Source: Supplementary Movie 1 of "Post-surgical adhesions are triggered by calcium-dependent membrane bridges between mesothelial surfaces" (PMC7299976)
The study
Surgical adhesions are bands of scar tissue that join organ surfaces. The authors model the contact between two organ surfaces in culture. They coat microcarrier beads with human mesothelial cells (Met-5A line), stress them (15 min of drying in air, or talcum powder), and place them on a monolayer of the same cells on a culture plate.

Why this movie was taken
It is part of the basic description of the bead-to-monolayer assay. Live confocal imaging, shown as a side view in one greyscale panel. Nuclei are labelled with Hoechst; the beads and cell outlines are not labelled. The supplement does not say which stress was used here, or how long after it filming began. No structures are labelled in the frames. The printed clock runs from 0:00:00 to 24:40:24 (read as h:min:s), about 10 min per frame if evenly spaced. Scale bar 15 µm.

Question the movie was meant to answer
When a cell-coated bead rests on a mesothelial monolayer, do the positions of the nuclei change over about a day, and if so where, when and in which direction?

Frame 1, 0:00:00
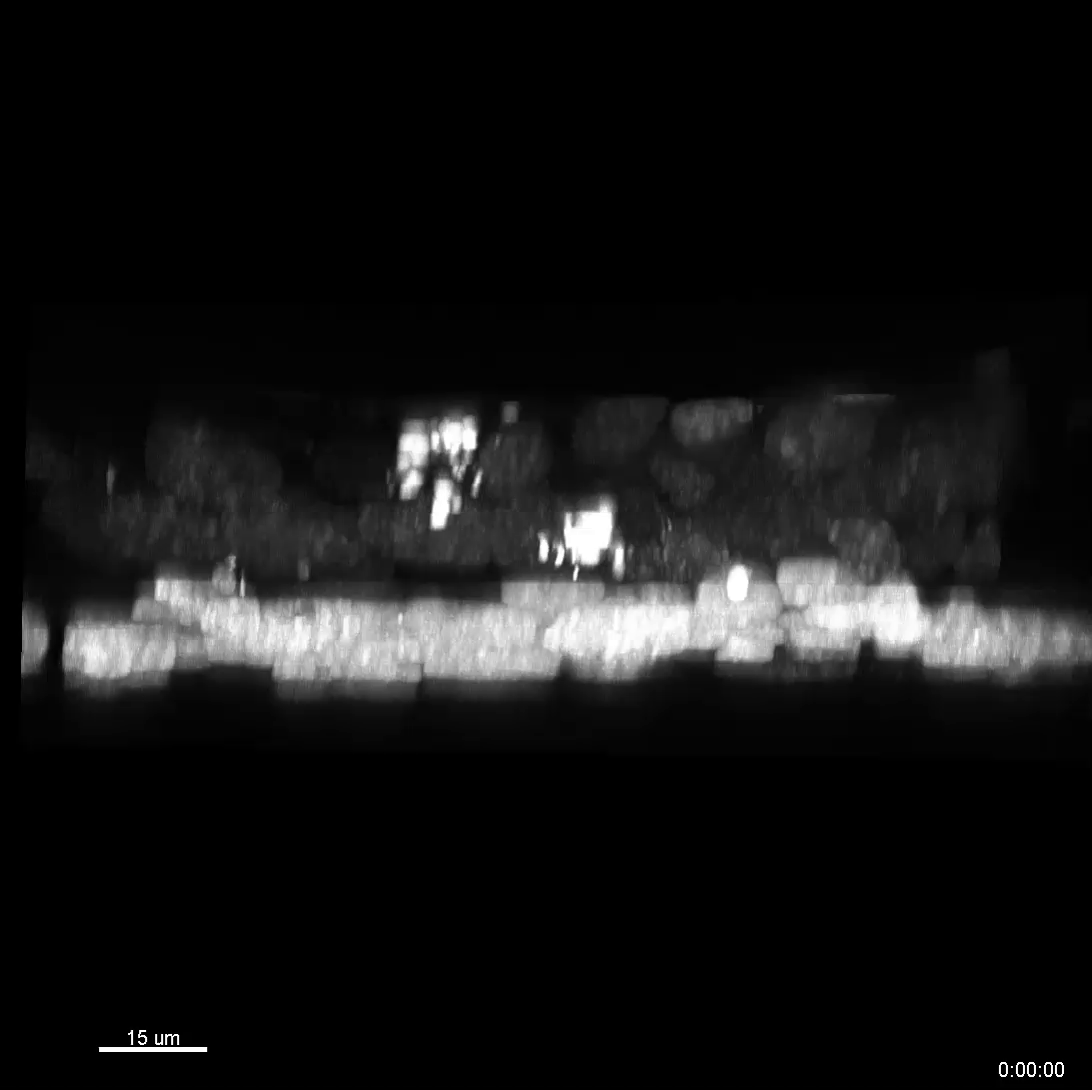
Two mesothelial surfaces have been brought face to face, imitating two organs touching after surgery. In the body, mesothelium is a single, flat, non-stick cell layer that lets organs slide. Drying or talc injures it, and the assay asks whether injured cells stay on their own surface or begin to bridge the contact. Hoechst reports only DNA, so nuclei stand in for cell bodies; junctions, protrusions and matrix cannot be seen.

At the start the two populations still look largely separate. The plate monolayer is probably the continuous band of bright nuclei, while the fainter rounded nuclei spread over roughly 25 µm above it most likely sit on the bead's curved underside. Their faintness may reflect weaker staining or light lost with depth. A narrow nucleus-free gap divides the tiers in places, but cytoplasm could already span it. Toward one side, several nuclei sit higher than the band and come close to the upper ones; this could be early piling up, or separate nuclei overlapping, because the side view is a perspective projection through a thick volume and position in depth can pass for height.

The intensely bright, broken clusters in the upper tier and the small compact body on the band resemble condensed, fragmented chromatin from dying cells, plausibly stress damage, although fluorescent debris is possible. Direction of movement cannot be judged yet.

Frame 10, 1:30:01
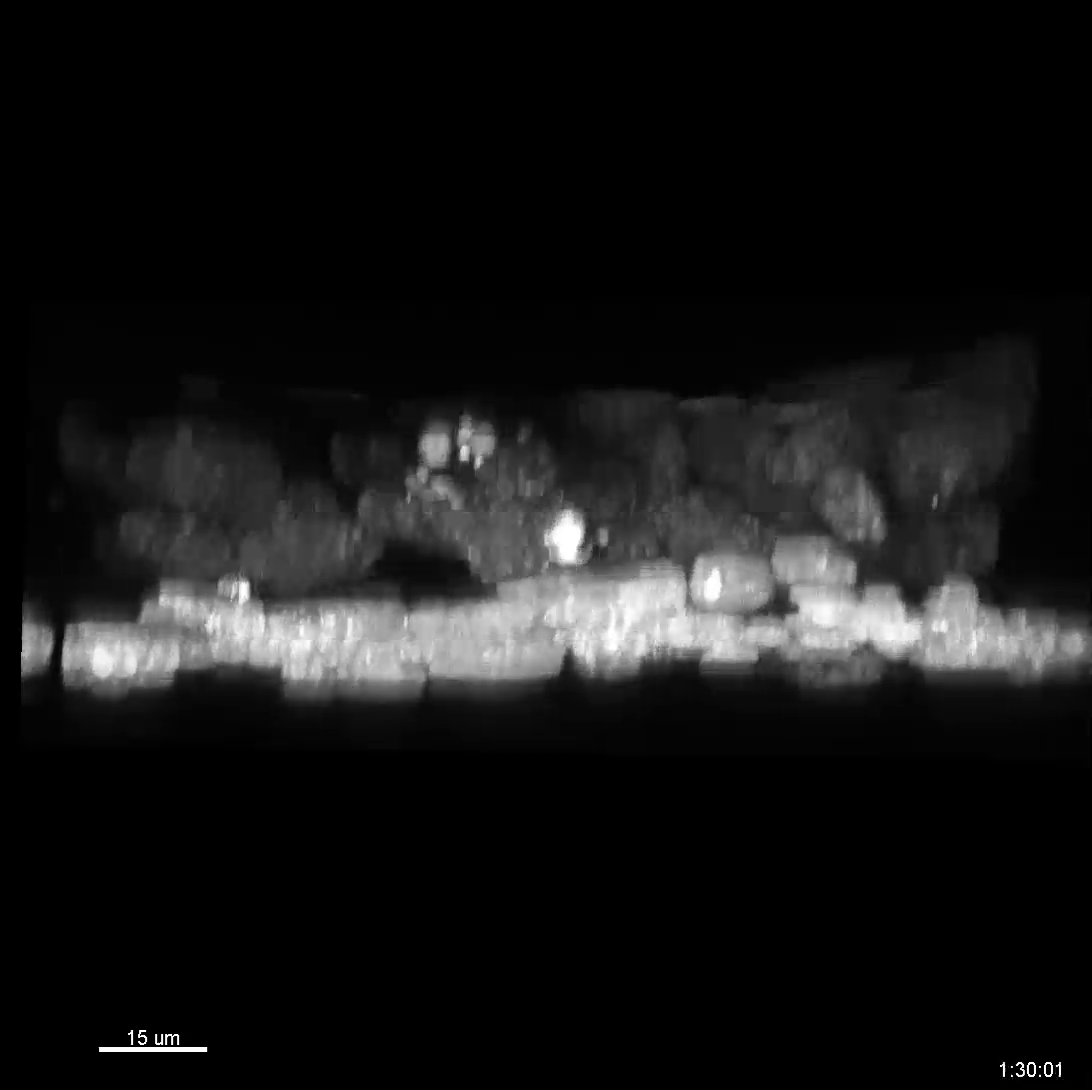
Cells at the contact are starting to rearrange locally, and some nuclei on the plate side are shifting toward the bead. The central shoulder of the band rises and spreads by about 2-3 µm, and two neighbouring nuclei stand further out of the band. The plate far from the contact first sinks by about 1 µm and then regains roughly half of that after 1:00; this is focus or stage drift, and it is too small and in the wrong net direction to explain the shoulder. Crawling over neighbours, crowding, rounding or movement in depth could each lift a nucleus this far in the view; none has clearly crossed.

Faint upper-tier nuclei now abut the raised shoulder, and beside it the gap becomes a deeper pocket, about 13 µm wide and 7 µm high. Not all movement is plateward: one upper nucleus tilts and climbs roughly 5 µm.

The presumed dying-cell clusters lose fragments and dim or compact while the band stays bright, so bleaching alone is unlikely; breakup or engulfment by neighbours is plausible. The compact body on the band slides about 3-4 µm across the smooth, rounded nucleus it overlaps, from its middle to its side, while that nucleus hardly moves. It is therefore probably a separate fragment or cell in front of or behind it.

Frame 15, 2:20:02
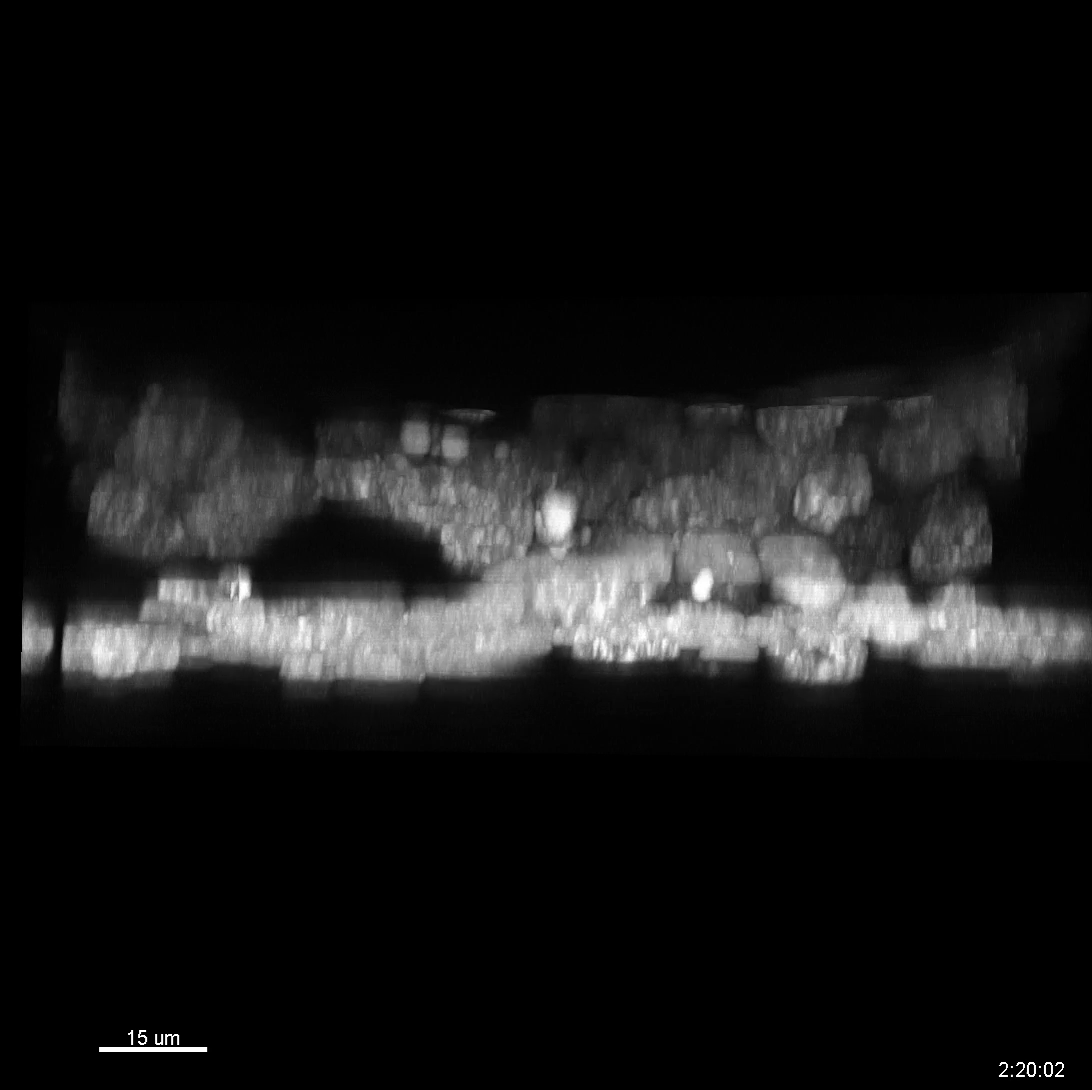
Contact is becoming patchy: plate-side nuclei keep rising at the central shoulder, while bead-side nuclei draw away beside it. The shoulder's top gains about another 3-4 µm beyond a rise of under 1 µm shared by the whole plate, which is focus or stage drift. The smooth nucleus next to it rises by about 3 µm, leaving a dark space beneath. It now sits level with the lowest bead nuclei, but cannot be said to have crossed. The compact body does not follow it and ends at its lower edge, which again suggests a separate chromatin fragment.

The nucleus-free pocket doubles to about 28 µm wide and 13 µm high, mostly by 2:00, as its roof lifts while its floor holds. Several upper-tier nuclei, including the bright condensed one, rise about 2-4 µm and sway sideways together by several micrometres, far more than the plate shifts. This supports their bead identity and suggests the bead is rolling, tilting or being lifted, though local retraction may contribute.

The remaining paired condensed bodies become smooth as small fragments disappear, consistent with continuing clearance. The sudden sharpening of bead nuclei at 2:00 is a change in video quality, so it says nothing about chromatin.

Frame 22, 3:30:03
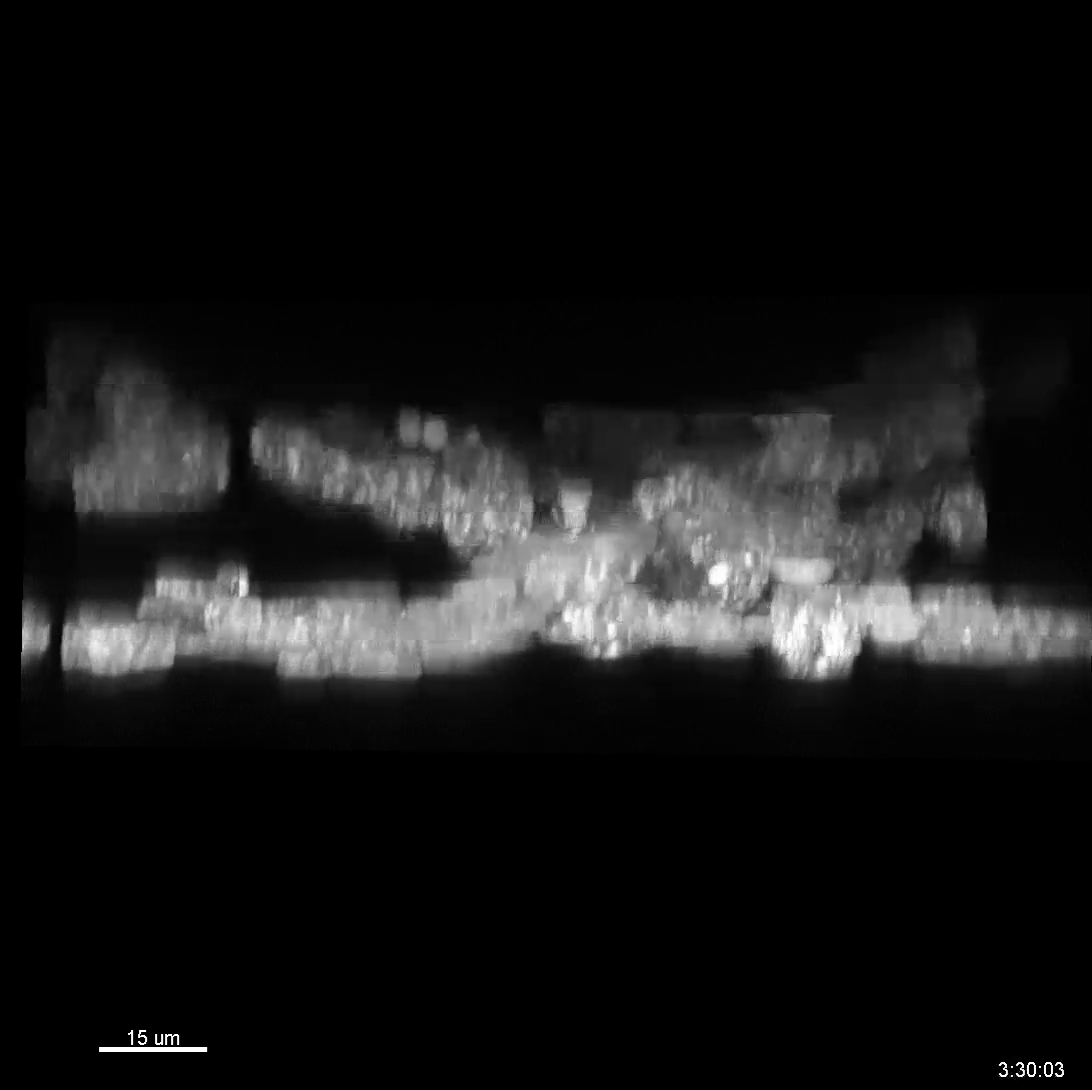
The two surfaces now look joined at one central column of nuclei while pulling apart beside it. The plate shoulder gains little height, but its crest leans upward into the bead tier, and a sloping file of bead nuclei runs down to meet it, so the tiers can no longer be separated there. This suggests bridging, although overlap in the side view could mimic it and no nucleus has been followed across.

Beside the column, the outermost bead nuclei rise by about 3-6 µm, slide about 5 µm outward and part from the file, opening the pocket sideways over a plate that itself shifts by less than 1 µm. The nuclei farthest from the contact move most, as they would if the whole bead rolled or turned, including toward or away from the viewer. Bead movement could therefore account for much of the separation, with local detachment or crawling as possible additions.

The smooth nucleus loses its clear outline by 3:00, and speckled chromatin now surrounds the compact body, partly filling the space below. Either this nucleus came down or another entered, so its earlier rise may not be lasting. A neighbouring plate nucleus becomes taller, brighter and coarsely clumped, perhaps from rounding or chromatin condensation, while the bright condensed body above the shoulder shrinks and dims, consistent with breakdown.

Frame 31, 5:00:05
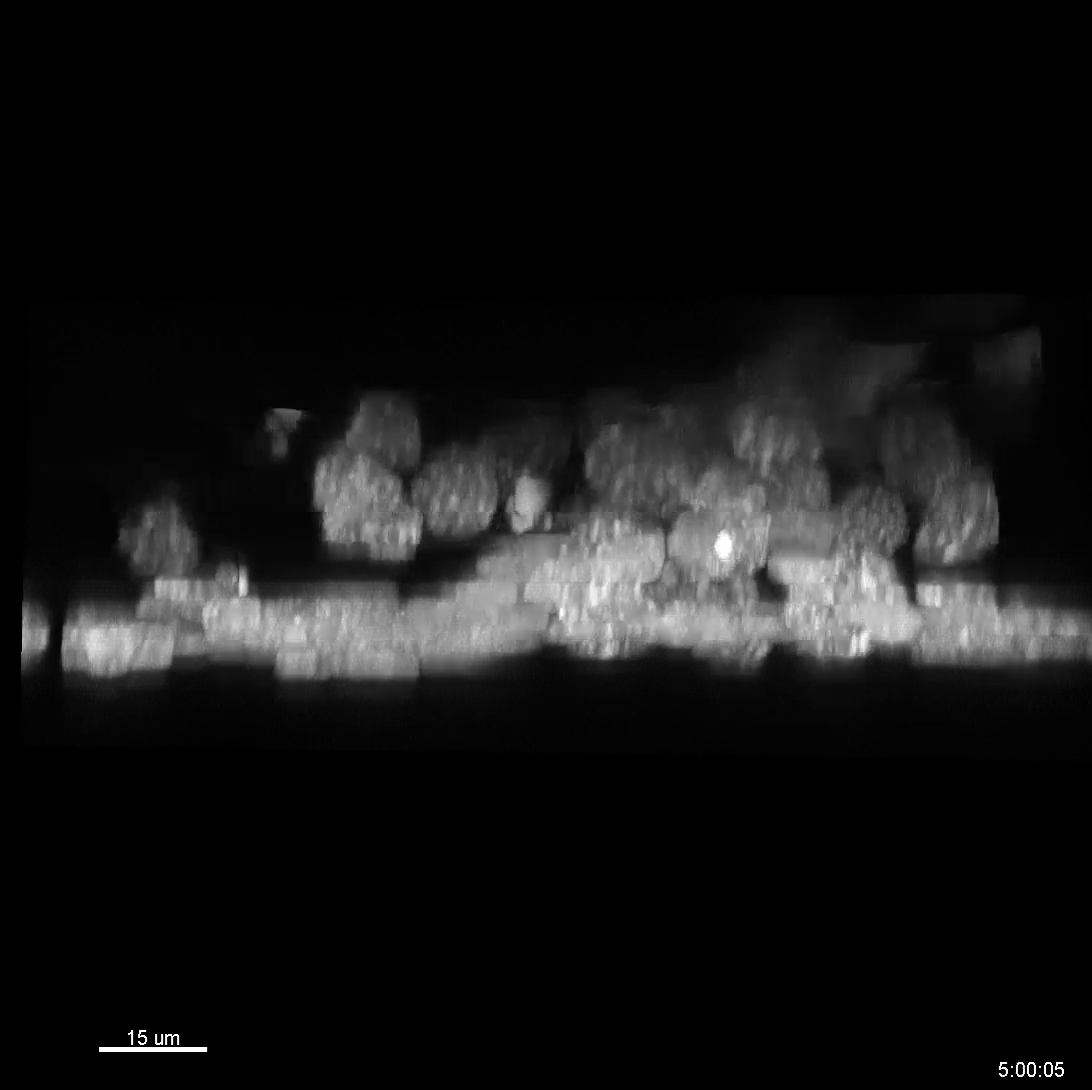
The bead side is sagging back and breaking into looser, rounded units, so the earlier separation beside the central column was not a lasting peel-off. The outermost bead nuclei leave the imaged volume by 4:00, and the sloping file levels into distinct round nuclei, its outer end dropping several micrometres over a steady plate. Rounding would fit cells losing spread attachment to the bead, though turning of the bead could look similar. A faint nucleus appears at the outer edge by 4:20 and descends about 6-7 µm, abutting the raised plate nuclei by 5:00; contact with their cells is possible, integration unproven. Its former neighbours bunch inward.

In the column, nuclei also climb. After 4:00 the compact body and a now well-outlined nucleus rise together by about 4 µm; engulfed chromatin or overlap could explain this. Next to it, the tall, bright, clumped plate nucleus changes abruptly between 4:40 and 4:50: speckled chromatin now reaches higher, and a small compact bright piece remains at the base of the plate. Cell division and chromatin fragmentation in a dying cell are both possible, and DNA stain alone does not decide between them. The paired condensed bodies rise to the imaging limit, so their loss need not mean clearance.

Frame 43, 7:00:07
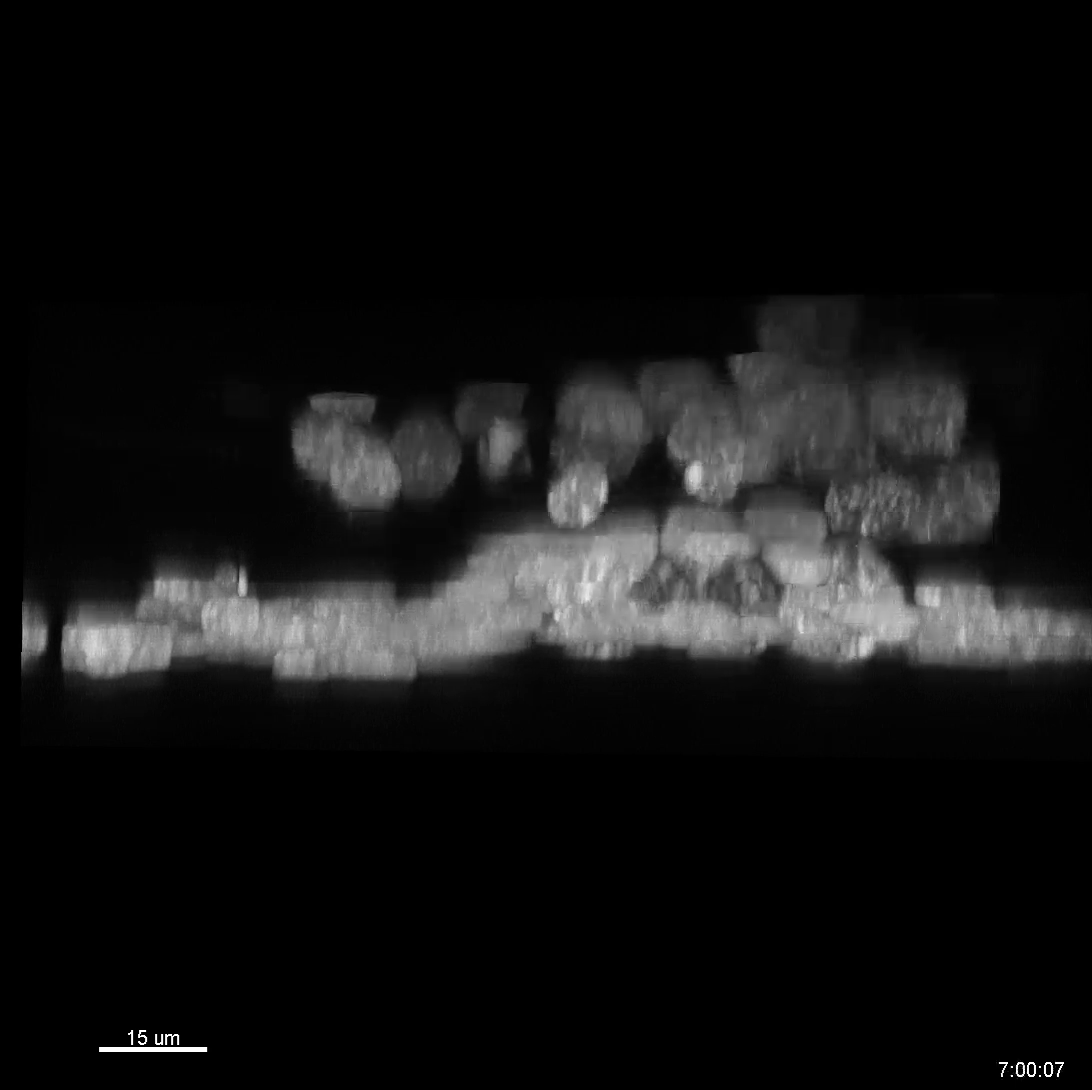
The bead side is lifting away from most of the central contact, so the joining seen at 3:30 was temporary or partly overlap. The outer bead nuclei dip slightly until about 5:40, then the tier climbs by about 5-8 µm and opens a dark cleft above the mound while the plate holds still. The compact body rises about 9 µm with it, while smooth nuclei it overlapped stay behind, which places it with the bead. Near-coordinated ascent suggests bead movement more than independent crawling.

A bright, speckled nucleus emerges from the mound around 6:00 and rises with the tier, hanging just clear by 7:00. It could be a plate cell captured by the bead or a bead cell pulled back out; its origin is untraced.

The plate mound stays raised and layered without the bead against it, supporting genuine piling up. Toward the opposite flank, bead nuclei still nearly touch plate nuclei, so attachment may persist there. The faint outer nucleus narrows to a straight-edged sliver and is gone by 5:20, as if it passed out of the imaged volume, so it is unknown whether its contact with the plate was kept.

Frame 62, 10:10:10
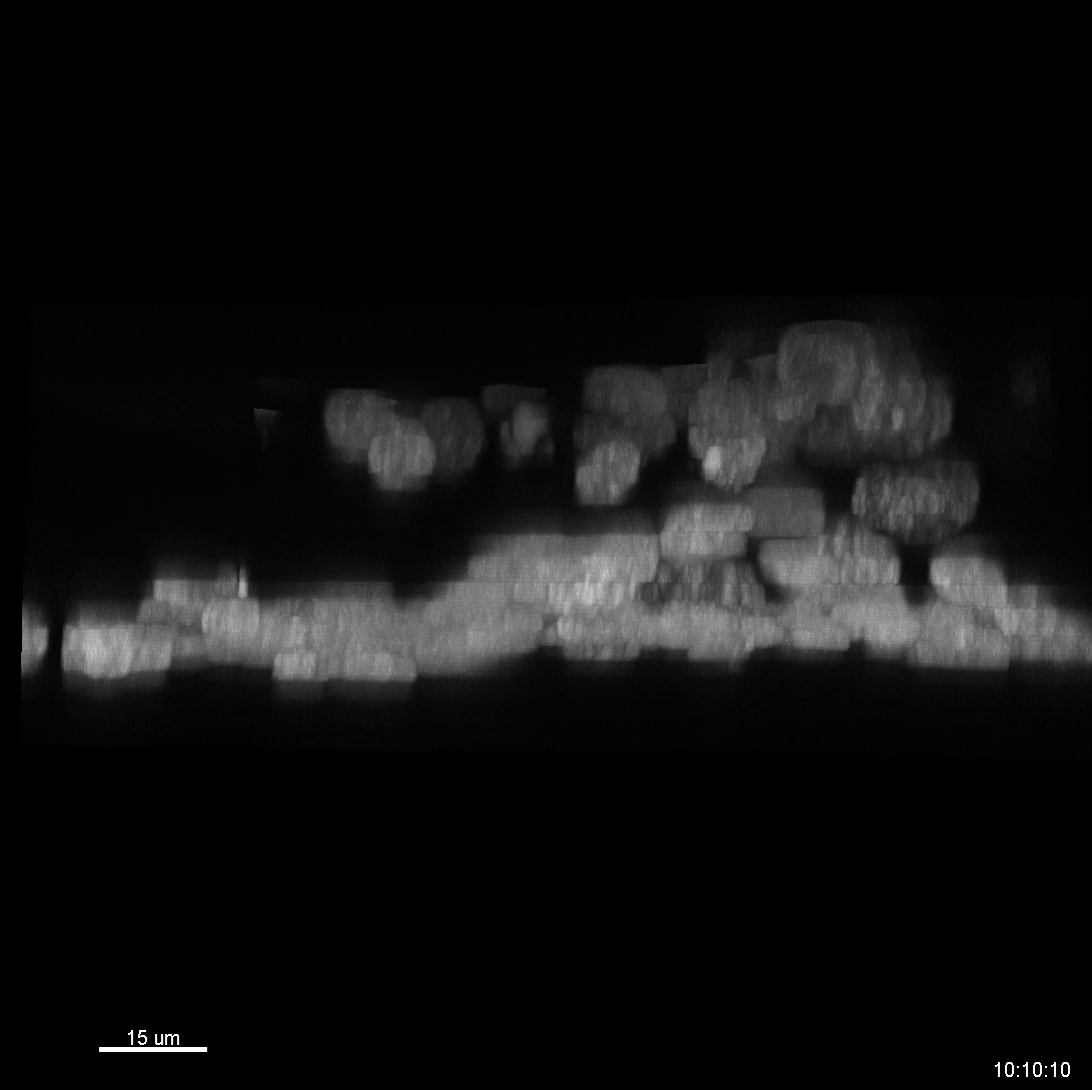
The plate cells stay stacked, and now do so without the bead's direct support. The main rearrangement shifts to the opposite flank, where the two surfaces still nearly touch. Between 8:00 and 8:40 the dome of speckled nuclei there resolves into an upper and a lower layer, and beside it a smooth plate-side nucleus appears about 5 µm above its surroundings, level with the bottom of the nearest bead nucleus. Over the same period the paired bead nuclei above narrow to one outline. A bead cell may have crossed down, but the smooth and speckled chromatin look different, so a rising plate cell plus overlap of the bead pair is at least as likely.

Elsewhere the bead tier slowly draws inward and rises about 2-3 µm, widening the cleft over the central mound. The speckled nucleus of uncertain origin goes with it, so it is now firmly on the bead side. The mound's persistence suggests active restacking or stable cell-cell adhesion, though Hoechst cannot show junctions. The plate away from the contact barely changes.

